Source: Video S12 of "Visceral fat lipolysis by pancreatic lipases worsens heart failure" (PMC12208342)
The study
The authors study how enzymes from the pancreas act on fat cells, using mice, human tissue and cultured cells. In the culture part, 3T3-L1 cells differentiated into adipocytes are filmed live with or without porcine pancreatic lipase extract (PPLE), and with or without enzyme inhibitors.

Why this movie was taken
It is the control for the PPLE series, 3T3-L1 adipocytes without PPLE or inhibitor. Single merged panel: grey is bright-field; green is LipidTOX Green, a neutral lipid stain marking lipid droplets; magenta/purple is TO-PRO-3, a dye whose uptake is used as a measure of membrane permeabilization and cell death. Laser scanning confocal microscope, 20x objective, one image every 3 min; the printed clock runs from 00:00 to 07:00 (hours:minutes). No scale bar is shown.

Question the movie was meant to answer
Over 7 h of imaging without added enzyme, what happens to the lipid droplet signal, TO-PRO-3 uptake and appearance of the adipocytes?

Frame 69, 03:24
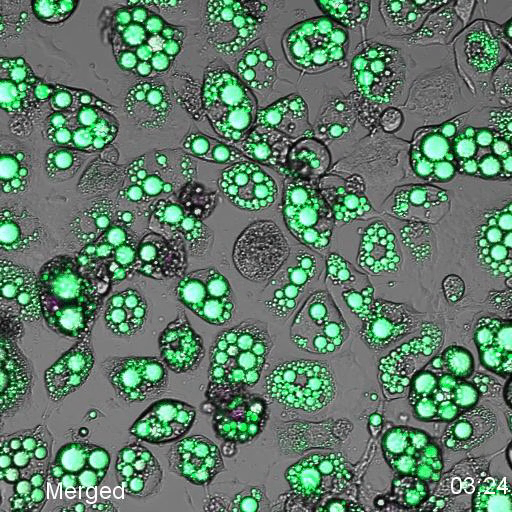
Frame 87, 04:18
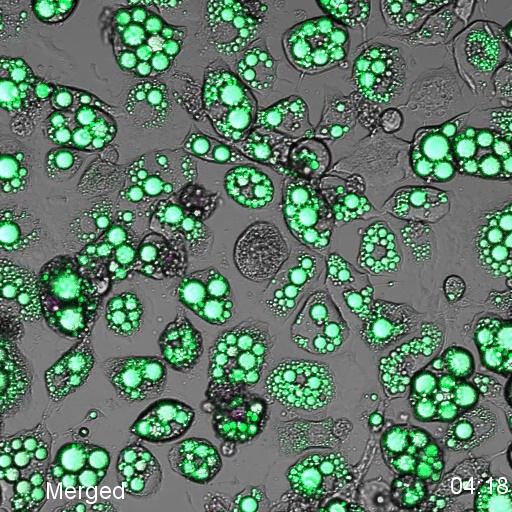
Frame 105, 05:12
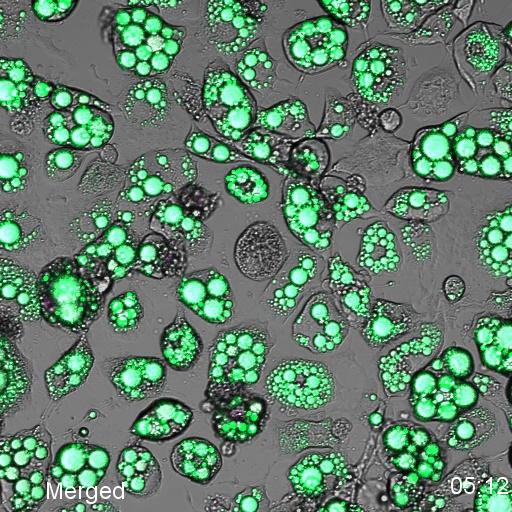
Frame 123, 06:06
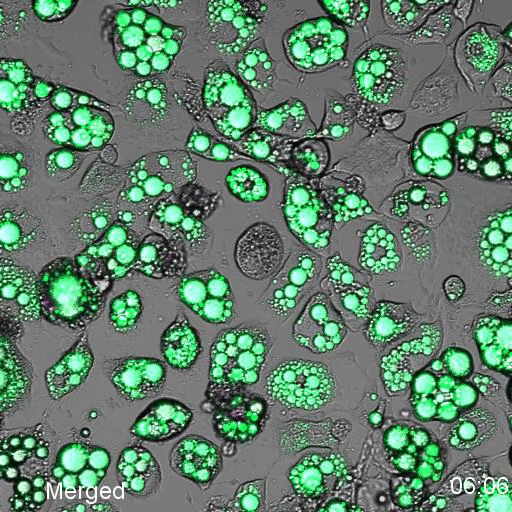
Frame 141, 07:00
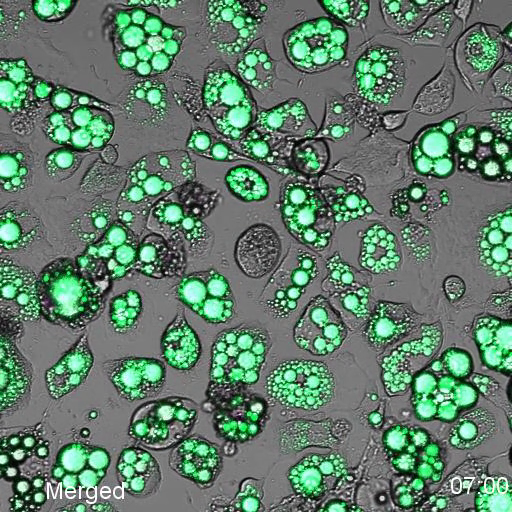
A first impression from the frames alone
An adipocyte balloons and loses its outline with almost no TO-PRO-3 signal. Seen: clear cytoplasm widens from about 05:45, the outline fades around 06:24 and dark-rimmed droplets remain with reduced LipidTOX; TO-PRO-3 is at most a faint tint. Inference: lysis occurred, but depleted or bleached dye, a nucleus out of plane or a washed-away nucleus hid it. If general, dye counts understate death in the control and bias comparison with enzyme-treated cells.

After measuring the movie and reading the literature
Untreated fat cell bursts, barely showing death dye
In the untreated control movie one fat cell swells and bursts between two closely spaced frames, and its nucleus afterwards shows a faint death-dye tint that is several times weaker than in cells dying in an enzyme movie, so it is easy to miss by eye.

What could not be tested comes first: there is no separate TO-PRO-3 channel, z-stack, dye re-addition or second untreated adipocyte movie, so the cause of lysis, the reason for the weak dye and any bias in the paper's counts remain inference.

Seen: one adipocyte with a dominant droplet swells from about 05:45. Its outline is continuous at frame 128 (06:21) and mostly gone at frame 130 (06:27), with a faint arc left. Rim contrast drops at that step while background stays level. Dark-rimmed droplets remain. LipidTOX falls 34-37% in this cell but not in two neighbours, so field-wide bleaching or defocus does not explain it. I take this as lysis of 1 cell.

The stain is faint rather than absent. The nuclear region between the droplets becomes slightly pink. A search for compact new magenta objects of at least 60 px gave three, all in cells that lost LipidTOX: the target and two others. No rupture was visible in those two, so their death is inferred. Evidence against: the score partly rises because green is lost, a looser search gave about 100 fringe-like objects, and a fourth swelling cell showed no dye. The nucleus being washed away or out of plane is less likely, since a textured region stays in place.

The six largest new nuclei in the HbPLA2 movie average 22-49 on this score against 6-7 here, 3-7 times brighter, and there outlines vanish while droplets persist and nuclei stain plainly. The orlistat movie is mixed: it contains bright and many faint new objects, and one stained nucleus that disperses. Low signal in this recording fits the dim, fading old nuclei, but the PPLE movie also starts dim, so this is not decisive.

The passages I read do not report lysis in controls. Figure 6E gives change over control, and the 'Con 7h' picture is a crop that leaves out all three cells. By eye, its merged panel resembles an early frame and its bright-field panel the end; I do not know why. Figure 7 and Figure S17 images were not viewed.

Nearest known work that I opened is the source paper's own HbPLA2 result; what is new is one untreated cell with faint stain. Necrotic swelling and imperfect dye scoring are familiar (established knowledge). Three cells cannot alter the PPLE conclusion, where destruction is widespread, so interest is modest.

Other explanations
1. Intact, flattened or defocused cell: about 6%. For: faint arc near the old rim. Against: neighbours remain sharp and keep LipidTOX. The first reader's refuting test, a later z-stack, does not exist.
2. Nucleus washed away or out of plane: about 8%. For: one stained nucleus disperses in S15 between f108 and f116; one focal plane only. Against: a textured nuclear region stays between the droplets.
3. Tint is a colour-compression fringe or the result of losing green: about 20%. For: fringes over the whole field, merged compressed RGB, score coupled to green. Against: 3 of 3 compact objects of 60 px or more lie in the LipidTOX-losing cells and are positive in sign.
4. A distinct dye-excluding death: under 5%; nothing specific supports it.
5. LipidTOX loss as lipolysis: about 10%; droplets stay refractile, so dye loss or movement of droplets out of plane is likelier. Untested.

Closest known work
PMC12208342 (the source; the only paper opened): HbPLA2-treated 3T3-L1 cells lose membrane integrity with TO-PRO-3 uptake while droplets are minimally affected. Same: outline lost, droplets left. New here: it happens in 1 untreated cell, with faint stain.
Listings only, not opened: PMC5007472 (real-time propidium iodide on single bacteria); PMC13017253 (assay choice in complement lysis); PMC5407891 (live 3T3-L1 droplet fusion and re-proliferation); PMC4649531 (nucleosome release from dying cells). Each shares live dye, lysis assay, cell type or DNA loss, but none is shown to report this case.
Seven searches covered titles and abstracts only, so failure to find it is weak evidence.

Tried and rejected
Repeated frames: none (differences 5.8-24.2). Global bleaching or focus as cause of LipidTOX loss: rejected by level neighbours. 'Old dead A' late values unusable (a droplet covers it). Loose magenta search: uninformative (about 100 objects). The 60-px search finds 43 new objects in S16, so it works on a visible case, but merges debris in S13-S15. The green-drop map flags 17 regions, many on moving, shrinking or old dead cells by eye; not every one was inspected, so 3 is not a full census. My first draft said the nuclei were about ten times fainter and that the pattern was absent from all other movies; the numbers support 3-7 times against S16 only, and S15 is mixed. Not possible: raw TO-PRO-3 channel of S12 (S17 shows that channel for HbPLA2 only), z-stack, dye re-addition, LDH for this field.

